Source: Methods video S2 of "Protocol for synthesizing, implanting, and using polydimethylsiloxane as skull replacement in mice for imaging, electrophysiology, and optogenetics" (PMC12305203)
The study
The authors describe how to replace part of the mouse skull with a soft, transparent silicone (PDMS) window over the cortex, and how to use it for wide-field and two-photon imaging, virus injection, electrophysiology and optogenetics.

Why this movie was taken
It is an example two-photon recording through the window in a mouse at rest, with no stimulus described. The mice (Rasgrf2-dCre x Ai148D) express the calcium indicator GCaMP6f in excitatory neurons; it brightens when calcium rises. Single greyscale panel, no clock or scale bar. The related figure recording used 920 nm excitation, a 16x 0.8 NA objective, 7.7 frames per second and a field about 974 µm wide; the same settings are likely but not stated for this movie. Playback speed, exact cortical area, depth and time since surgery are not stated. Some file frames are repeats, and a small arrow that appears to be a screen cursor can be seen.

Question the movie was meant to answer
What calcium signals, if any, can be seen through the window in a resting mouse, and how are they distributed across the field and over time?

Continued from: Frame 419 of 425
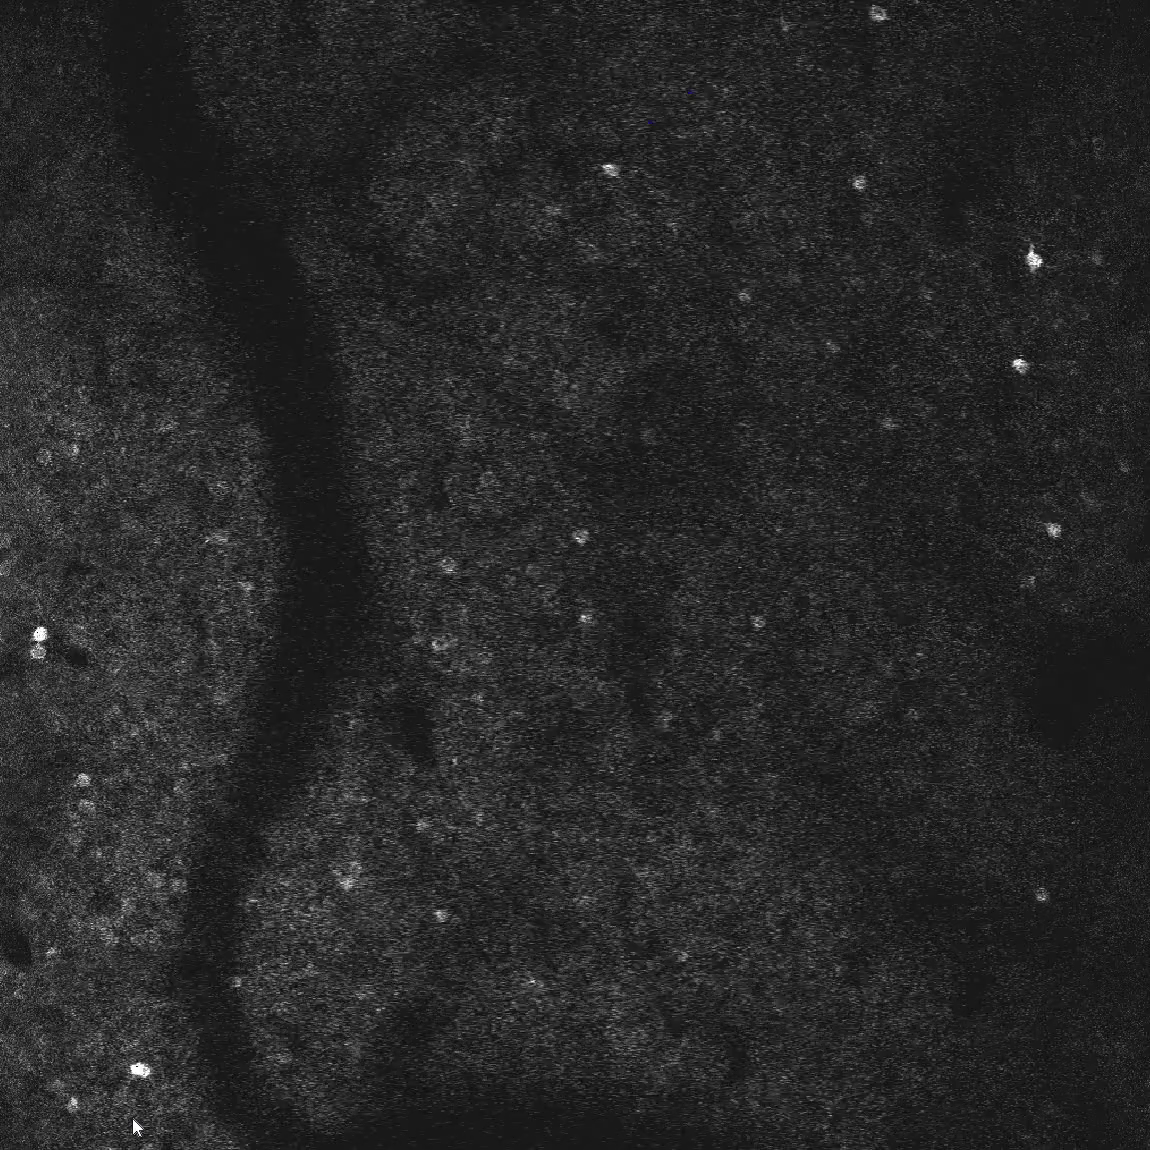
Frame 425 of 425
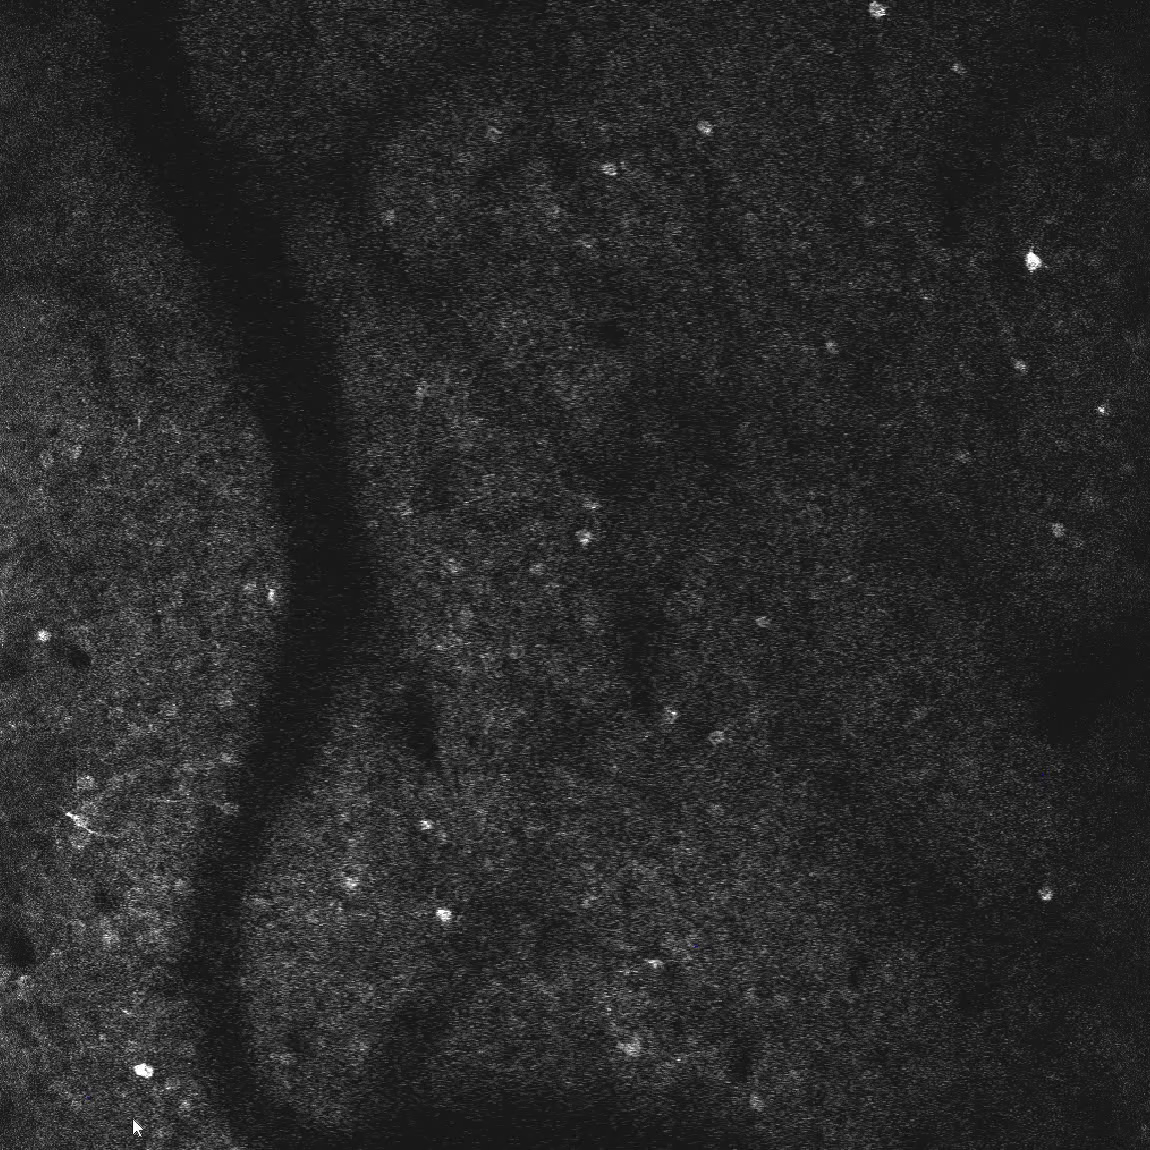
Pyramidal cells are still firing in brief, separate bouts as the movie ends. Near the lower border, a neuron absent at first lights up to saturation with a short process within one frame, then fades over the next few to a faint body in place. This abrupt rise and slower fall is what fast calcium entry followed by slower clearance would produce.

The tissue is displaced at the start and slides back in the next distinct frame. As it does, the neighbour of the soma beside the small edge vessel fades within two distinct frames, while that soma stays moderately bright. The pairing was therefore probably revealed, at least in part, by depth. Across the lower vessel, one soma regains its brightness with the same return and then sinks back, its neighbour peaks later, and a third stays visible throughout. The first cell's flare may thus be refocusing, but its later fall in place fits clearance.

A far-side soma and one near the lower edge remain saturated, probably from repeated spiking. At the end, a thin branched process appears on the brighter side, probably a dendrite, though slight depth drift could have revealed it.

Overall, the movie shows sparse, staggered spontaneous activity on both sides of the vessel, interrupted by tissue movement, with no clear field-wide event.

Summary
Layer 2/3 pyramidal neurons, the main GCaMP6f-expressing cells expected in this line, admit calcium when they spike. GCaMP6f brightens quickly and fades as pumps and exchangers clear the calcium. In wide fields like this one, most single spikes go undetected [PMC8060029], so visible transients mainly report bursts. Only 265 of the 425 file frames are distinct, and playback speed is not stated, so I give frame numbers. Clear transients typically lose half their brightness in about two distinct frames, roughly a quarter of a second if 7.7 frames per second applies.

At frame 1 a few dozen somata stand out. By frame 54 individual cells brighten and fade at different times. From frame 102 to about 117 the cortex leaves the plane, with a second jump at 110, and whole sets of bright somata are exchanged. A second excursion runs from about 204 to 217, and a smaller one from about 274 to 282, with a one-frame shift at 315. From about 345 to the end the tissue is repeatedly unsteady, most clearly near 393. Between these, cells complete staggered transients, some prolonged, probably through repeated spiking.

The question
Partly answered. Resting pyramidal neurons show spontaneous somatic calcium transients, and probably dendritic ones. Active cells are scattered on both sides of the large vessel. Of 250 cells that brightened at some time, about a dozen were bright at once in steady frames. Rises and falls in place show this best in frames 1 to 100, 118 to 203, 218 to 267 and 285 to 344. Neighbours usually follow separate schedules. More cells than usual are bright at about 270 to 284 and 351 to 361, roughly doubling the count. Both swells accompany tissue movement, and the cells normally visible in the plane do not rise with them, so they cannot be taken as network events. I saw no clear field-wide event.

Frames 102 to 117 and 204 to 217 cannot be read as activity, because depth changes swap the visible cells, and frames after 345 need caution. Clipped brightness and unknown timing prevent estimates of transient size or rate. Without behavioural recording no cause can be assigned.

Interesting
First, the elongated cell near the lower vessel repeatedly flares with the same forked processes (frames 163, 177, 332, 351 and 399 to 401). At 332 the tissue is steady, and the forks are gone in the next distinct frame while the soma stays bright. Bursts may send back-propagating spikes into its dendrites. I am fairly confident for 163 to 332, less for 351 and 399, when the plane had moved. Fast volumetric imaging with a patch recording from the cell would test it.

Second, a soma beside the edge vessel and a distant one across the large vessel rise and fall together several times (frames 315 to 351). The middle peaks fall in steady tissue, so depth oscillation is unlikely. They may share recurrent or arousal-related input. Confidence is low, because they were picked after the fact, many pairs match as well in so short a stretch, and they do not co-vary throughout. Longer motion-corrected recordings compared with time-shuffled traces, plus pupil tracking, would test it.

Third, the cortex shifts abruptly and partly returns to similar planes, sliding sideways by up to about 15 µm if the field is 974 µm wide. Axial shifts of several micrometres are known in head-fixed behaving mice [PMC7318612]. A soft window may restrain the brain less than bone or glass. A few cells light up just before or as the tissue slides (near 100, 203 and 270), so movement or arousal could drive both. I am sure of the displacement but not its cause, since refocusing is possible. Video of the mouse, a logged focus position and a glass-window comparison would separate these.

